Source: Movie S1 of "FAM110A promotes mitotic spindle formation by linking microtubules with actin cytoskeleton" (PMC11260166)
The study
The authors work with cultured human RPE1 cells (hTERT-immortalized) and ask what FAM110A, a protein they had earlier found at spindle poles, does during cell division. They remove it with siRNA and film living cells.

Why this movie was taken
It compares two cells side by side. Left (siNC): control siRNA. Right (siFAM110A): siRNA against FAM110A. Both stably express a shuttling actin chromobody, a GFP-tagged actin nanobody that can be in nucleus or cytoplasm and is used to show actin filaments. Only this GFP channel is shown, in greyscale; microtubules and DNA are not visible. Images are single confocal (Airyscan) slices, in the plane where the nucleus was largest. According to the methods, filming began about 1 min before nuclear envelope breakdown and ran until the metaphase plate formed. Frames are 25 s apart; the printed clock (min:s) runs from 00:00 to 11:40. It is not stated whether 00:00 marks envelope breakdown in this file. Scale bar 10 µm.

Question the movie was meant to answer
How is the actin signal distributed over time as cells enter and go through early mitosis, and does it differ between control and FAM110A siRNA cells?

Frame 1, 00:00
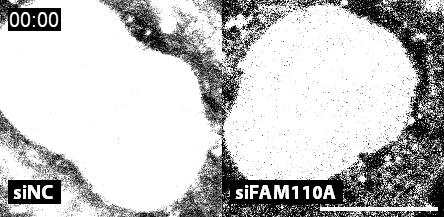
Both RPE1 cells still have a closed nuclear envelope, so nucleus and cytoplasm remain separate compartments. The actin chromobody fills each nucleus up to a sharp border, with a much dimmer cytoplasm around it. The probe is a small nanobody-GFP that shuttles through nuclear pores and binds actin, so nuclear signal combines unbound probe with probe on actin and does not by itself show filaments. The nuclei are saturated at this display setting, hiding any internal structure.

At mitotic entry, cells are known to break down the envelope, mix the two compartments, remodel cortical actin as they round up, and build a microtubule spindle from two centrosomes. In other work, actin filaments also form around centrosomes and within the spindle region. FAM110A sits at spindle poles, so the experiment asks whether losing it changes where actin gathers as the spindle forms.

The control cytoplasm contains brighter, cloudy regions away from the nucleus, while the knockdown cytoplasm is grainier with scattered bright spots, possibly actin patches or vesicles. The control nucleus is also elongated and indented, the knockdown nucleus rounder. With one cell each and possibly different probe expression, these differences cannot yet be attributed to FAM110A. Neither cell shows a spindle-shaped actin pattern.

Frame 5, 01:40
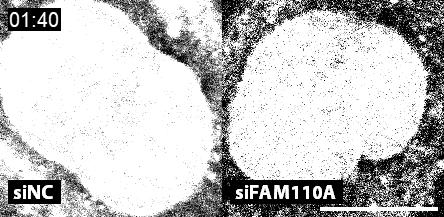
Both cells appear to be in the last stage before the nuclear compartment is lost: each nucleus still holds most of the chromobody behind a continuous border, but its retention may be starting to weaken. Unsaturated specks increase in both nuclei, mostly centrally in the control. Probe leaking through disassembling pores, condensing chromosomes excluding it, or bleaching could each cause this. The cytoplasm beside the control nucleus brightens slightly, hinting at a leak, while the knockdown cytoplasm stays level.

The envelopes are also being reshaped. The control nucleus draws in at one end and its waist becomes shallower. In the knockdown, the small notch on the lower side deepens into a cleft, while the opposite margin dents by 00:50 and a dimmer patch then appears progressively farther inside the nucleus. Dynein pulling on microtubules is known to deform and open the envelope at this stage (PMC8014196). In another FAM110A-depleted cell of this study with labelled microtubules, a similar notch and dim patch each lie at a centrosome, so these are probably the two centrosomes pressing in, although neither is labelled here. Neither cell shows a spindle-shaped actin pattern yet.

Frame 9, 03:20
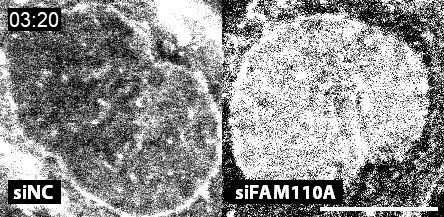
The control cell loses its nuclear compartment, while the knockdown cell is still leaking. Control nuclear chromobody falls slowly until 02:30, then collapses by 02:55, and the cytoplasm beside it brightens as it empties. One end dims before the other, suggesting that the envelope failed locally and the freely diffusing probe drained out. Bleaching could not produce so sudden and lopsided a loss.

By 03:20 the control nuclear region is dimmer than much of the surrounding cytoplasm, which simple mixing would not produce. Condensed chromosomes probably exclude probe, while cytoplasmic actin holds it. A bright rim now follows the former nuclear border. In other human cells an actomyosin network forms on the outer face of the envelope before breakdown and stays on its remnants, and RPE cells also gather actin there (PMC6634967), so this is probably actin. Short rods and specks inside change between frames and could be transient filaments.

The knockdown nucleus dims gradually but stays brighter than its cytoplasm. Its dim patch reaches the middle of the nucleus by 02:30 and then lies beside a line running inward from the cleft, perhaps an envelope fold or actin beside a centrosome. Its later breakdown could simply reflect unaligned start times. Neither cell shows a spindle-shaped actin pattern.

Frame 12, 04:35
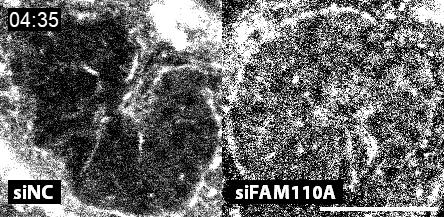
The control cell now assembles linear actin structures inside the former nucleus. Short curved segments at 03:45 give way to straighter, longer rods by 04:10, and by 04:35 several lines, the longest about 5 µm, run toward a central point. There they meet a wedge of probe-rich cytoplasm that has pushed in from the waist. Because the background keeps falling while the lines brighten and rearrange within 25 s, probe is probably binding actin bundles. Their aster-like convergence fits actin growing around a centrosome and along early spindle microtubules, as reported in RPE1 cells (PMC6520610). In another control cell of this study with labelled microtubules, some similar lines run beside microtubule bundles. Actin on infolded envelope remnants could look similar, and neither poles nor membranes are labelled here.

The knockdown cell empties gradually rather than abruptly. Its nuclear region falls by over a third between 03:45 and 04:35 and becomes nearly level with the brightening cytoplasm, over a minute after the control. A patchy rim persists. Two curved lines remain at the cleft and could be envelope folds carrying actin or actin beside a centrosome. Its sparser internal lines may partly reflect this earlier stage. Neither cell yet shows a bipolar pattern.

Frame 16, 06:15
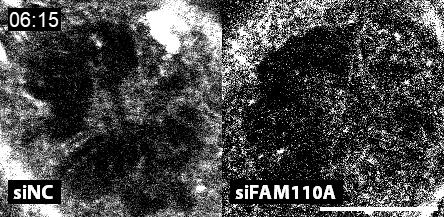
The control cell is dispersing what remains of its nuclear border, and cytoplasm is moving in among the chromosomes. Its longest internal line persists: by 05:00 its outer end reaches the former border, its inner end stays near the central point, and through 05:50 a line runs along the edge of the lower lobe, with a fainter trace at 06:15. An actin bundle fixed near a centrosome and lying between chromosome masses would behave this way, although actin on an infolded envelope remnant could too. The rim then breaks up, and by 06:15 a hazy, faintly fibrous probe-rich zone lies between dark patches, probably chromosomes excluding probe. This zone could be the early spindle region, containing actin or just cytoplasm.

The knockdown cell follows a similar course. Its cleft lines fade after 05:00, its rim thins, and probe-rich material spans the centre and the cleft side, leaving a dark, probably chromosome-rich crescent opposite. A few thin lines appear at 05:50, with only one faint streak persisting at 06:15. Its noisier signal hides weak filaments, but lines as strong as the control's at 04:10 to 05:00 should still show. This cell therefore probably forms fewer or weaker lines in this slice. Neither cell has a clear bipolar actin pattern.

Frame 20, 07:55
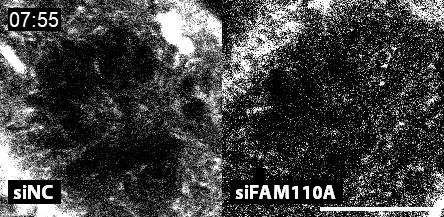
The control cell keeps its probe-rich zone between two dark, probably chromosome-filled regions, while the knockdown cell's comparable zone loses definition. In the control, fine streaks fan out from this zone at 06:40 but are mostly gone 25 s later, so any filaments there are short-lived or move out of the slice. The haze itself persists to 07:55, with faint oblique lines along its edges. It could be an early spindle containing actin, but cytoplasm filling the gaps between chromosomes would look similar.

In the knockdown, the streak seen at 06:15 is gone by 06:40, and the boundary between the dark crescent and the brighter centre then blurs, leaving a more uniform, dim interior with changing specks. Weaker actin assembly could explain this, as could chromosome movement, focal drift or bleaching in this noisier cell.

Outside the chromosome area, a thick, straight rod stands out in the control cytoplasm from 07:30, probably an actin bundle that forms there or enters the slice. Control cytoplasm also brightens around a dark body about 2 µm wide, strongest at 07:30; this may be transient actin around an organelle or a stray chromosome. Neither cell shows clear spindle poles.

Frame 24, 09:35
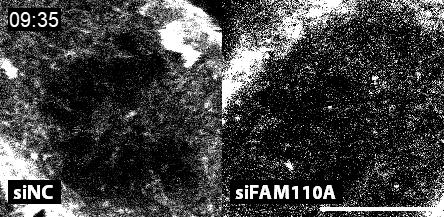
The control cell keeps a probe-rich zone between its two dark, probably chromosome-filled regions. By 09:10 this zone is broad and faintly fibrous and merges with the cytoplasm on one side, though it stands out less by 09:35. Its persistence fits a forming spindle region that holds some actin, but cytoplasm between chromosomes remains possible. Individual structures turn over faster: a beaded line about 3 µm long at the zone's edge sharpens at 08:45 and is gone by 09:10, and a short central rod is distinct at 09:35. The beaded line lies along the same lower dark region as the long line of 05:00 to 05:50, so actin may reassemble on a lasting track there. In the cytoplasm, the thick rod is about 4 µm long at 08:45 and shorter by 09:35.

In the knockdown, probe concentrates into a denser peripheral band with a sharper inner edge. Cortical actin may be gathering as the cell rounds, or rounding may bring more cortex into the slice. The dark, probably chromosome-rich area shifts about 1 µm inward. The interior stays dim, with only changing specks and no comparable central zone. This is compatible with less spindle-associated actin, but this cell's noise and later envelope breakdown prevent a firm comparison.

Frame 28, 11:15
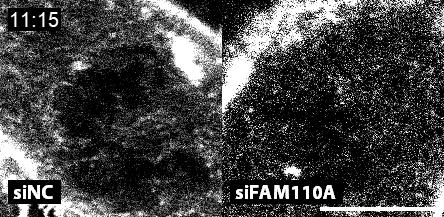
The control cell keeps its probe-rich zone between two dark, probably chromosome-filled regions, which have not visibly merged into one plate. Roughly parallel oblique streaks cross this zone at 10:25, including a central rod near where one lay at 09:35; by 11:15 the rod is gone but several fine parallel streaks still cross. Short-lived filaments along a young spindle would fit. In other cells, prometaphase chromosomes form a ring around the spindle, and a slice through one could give this layout, but no poles are labelled. A patch beside one dark region grows from 10:00, is brightest at 10:50 and remains bright at 11:15; it could be an actin patch or vesicle. The thick cytoplasmic rod is last seen at 10:00.

Control cortical probe sharpens into a thin band as the margin draws inward, and a dense mass beneath it becomes more compact, consistent with cell rounding.

The knockdown margin also retracts, keeping its dense peripheral band. Its interior still shows no comparable streaked zone, although streaks as strong as the control's should remain visible above its noise. One spot disappears at 10:00 and reappears nearby at 10:50, probably crossing the slice or reassembling. Focus, stage and cell-to-cell differences still prevent attributing the missing zone to FAM110A loss.

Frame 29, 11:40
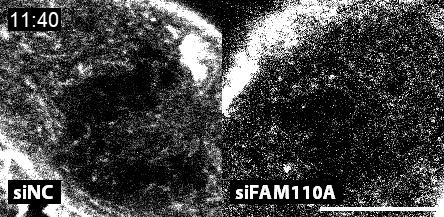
The control cell still has a faintly streaked, probe-rich zone between its dark, probably chromosome-filled regions. Fine streaks persist there, but no pole or single plate is distinguishable, so any spindle actin remains sparse and unproven. Short curved lines and patches stand out more clearly in the cytoplasm beside the dark regions. They may be new actin filaments, though one frame cannot exclude structures entering the slice. The patch that was brightest at 10:50 is fading. The dense mass under the cortex changes outline, so it is still remodelling.

The knockdown cell keeps its dense peripheral band and a dim interior. Its recurring spot is smaller and dimmer, and no streaked central zone has appeared.

Over the movie, both cells lose nuclear probe and form transient internal lines, but the control's lines are stronger and converge on a point, and only the control keeps a streaked central zone. Noise alone does not account for this difference. It is compatible with FAM110A supporting spindle-region actin, but one later-starting knockdown cell, in one optical slice and without spindle or DNA labels, cannot establish it.

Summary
RPE1 cells entering mitosis open the nucleus, mix its contents with cytoplasm and rebuild their actin as they round up. The chromobody reports this indirectly, because free and actin-bound probe look alike unless they form lines or patches. At 00:00 both nuclei retain the probe. The control nucleus loses most of it abruptly between 02:30 and 02:55, one end first; the knockdown nucleus leaks gradually and is level with its cytoplasm only at about 04:35. Rims then mark both former nuclear borders, probably actin on envelope remnants. Inside the control, lines converge on a central point by 04:35, probably early spindle actin around a centrosome. From 06:15 the control cell keeps a hazy, faintly streaked zone between dark regions where chromosomes probably exclude probe. Most streaks there change between frames, but one long line can be followed for over a minute. The knockdown's comparable zone blurs after 06:40. Later, both margins draw inward with dense peripheral probe, consistent with rounding. Neither cell shows a clear bipolar spindle or metaphase plate.

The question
The movie answers partly. Actin signal moves from a filled nucleus (00:00) to a rim and internal lines around envelope breakdown (03:20 to 05:50 in the control), then to the cell periphery, with faint, short-lived streaks among the chromosomes in the control (06:40, 09:35, 10:25, 11:15). The knockdown has a few curved lines at its cleft (04:35), thin lines at 05:50 and one streak at 06:15, but no converging array and no lasting streaked zone. Its noise alone does not explain this, because lines as strong as the control's would still show. That is compatible with FAM110A supporting spindle-region actin. It does not establish it: there is one cell per condition, the knockdown breaks down over a minute later, focus may drift, and neither spindle nor chromosomes are labelled.

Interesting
1. The control nucleus empties from one end first (02:30 to 02:55), whereas the knockdown leaks slowly. The control envelope may tear locally, perhaps near a centrosome. Another control cell in the study also empties gradually, so slow leakage need not come from FAM110A loss. I am fairly sure of the lopsided loss, but unsure of its cause. Filming labelled lamin and centrosomes in many cells, with and without dynein inhibition, would test this.

2. Rods and curved lines appear inside the former control nucleus from 03:20 to 04:35 and converge on a point; the longest stays near that point as its outer end reaches the border by 05:00. In other RPE1 work, actin forms at centrosomes and along microtubules at this stage (PMC6520610), so these lines may help organise early spindle microtubules. Envelope folds remain possible. Confidence is moderate to high for actin, moderate for a spindle link. Membrane, microtubule and DNA labels, a GFP-only control and acute Arp2/3 inhibition could test it.

3. A dense probe-rich mass beneath the control cortex is already part of the bright cytoplasm early on, stands out by 06:15 and persists to 11:40, becoming more compact as the margin retracts. It could be an actin reservoir, a retracting protrusion or folded cortex. Its identity is uncertain; full-volume imaging with a membrane marker, plus photobleaching, could distinguish these.

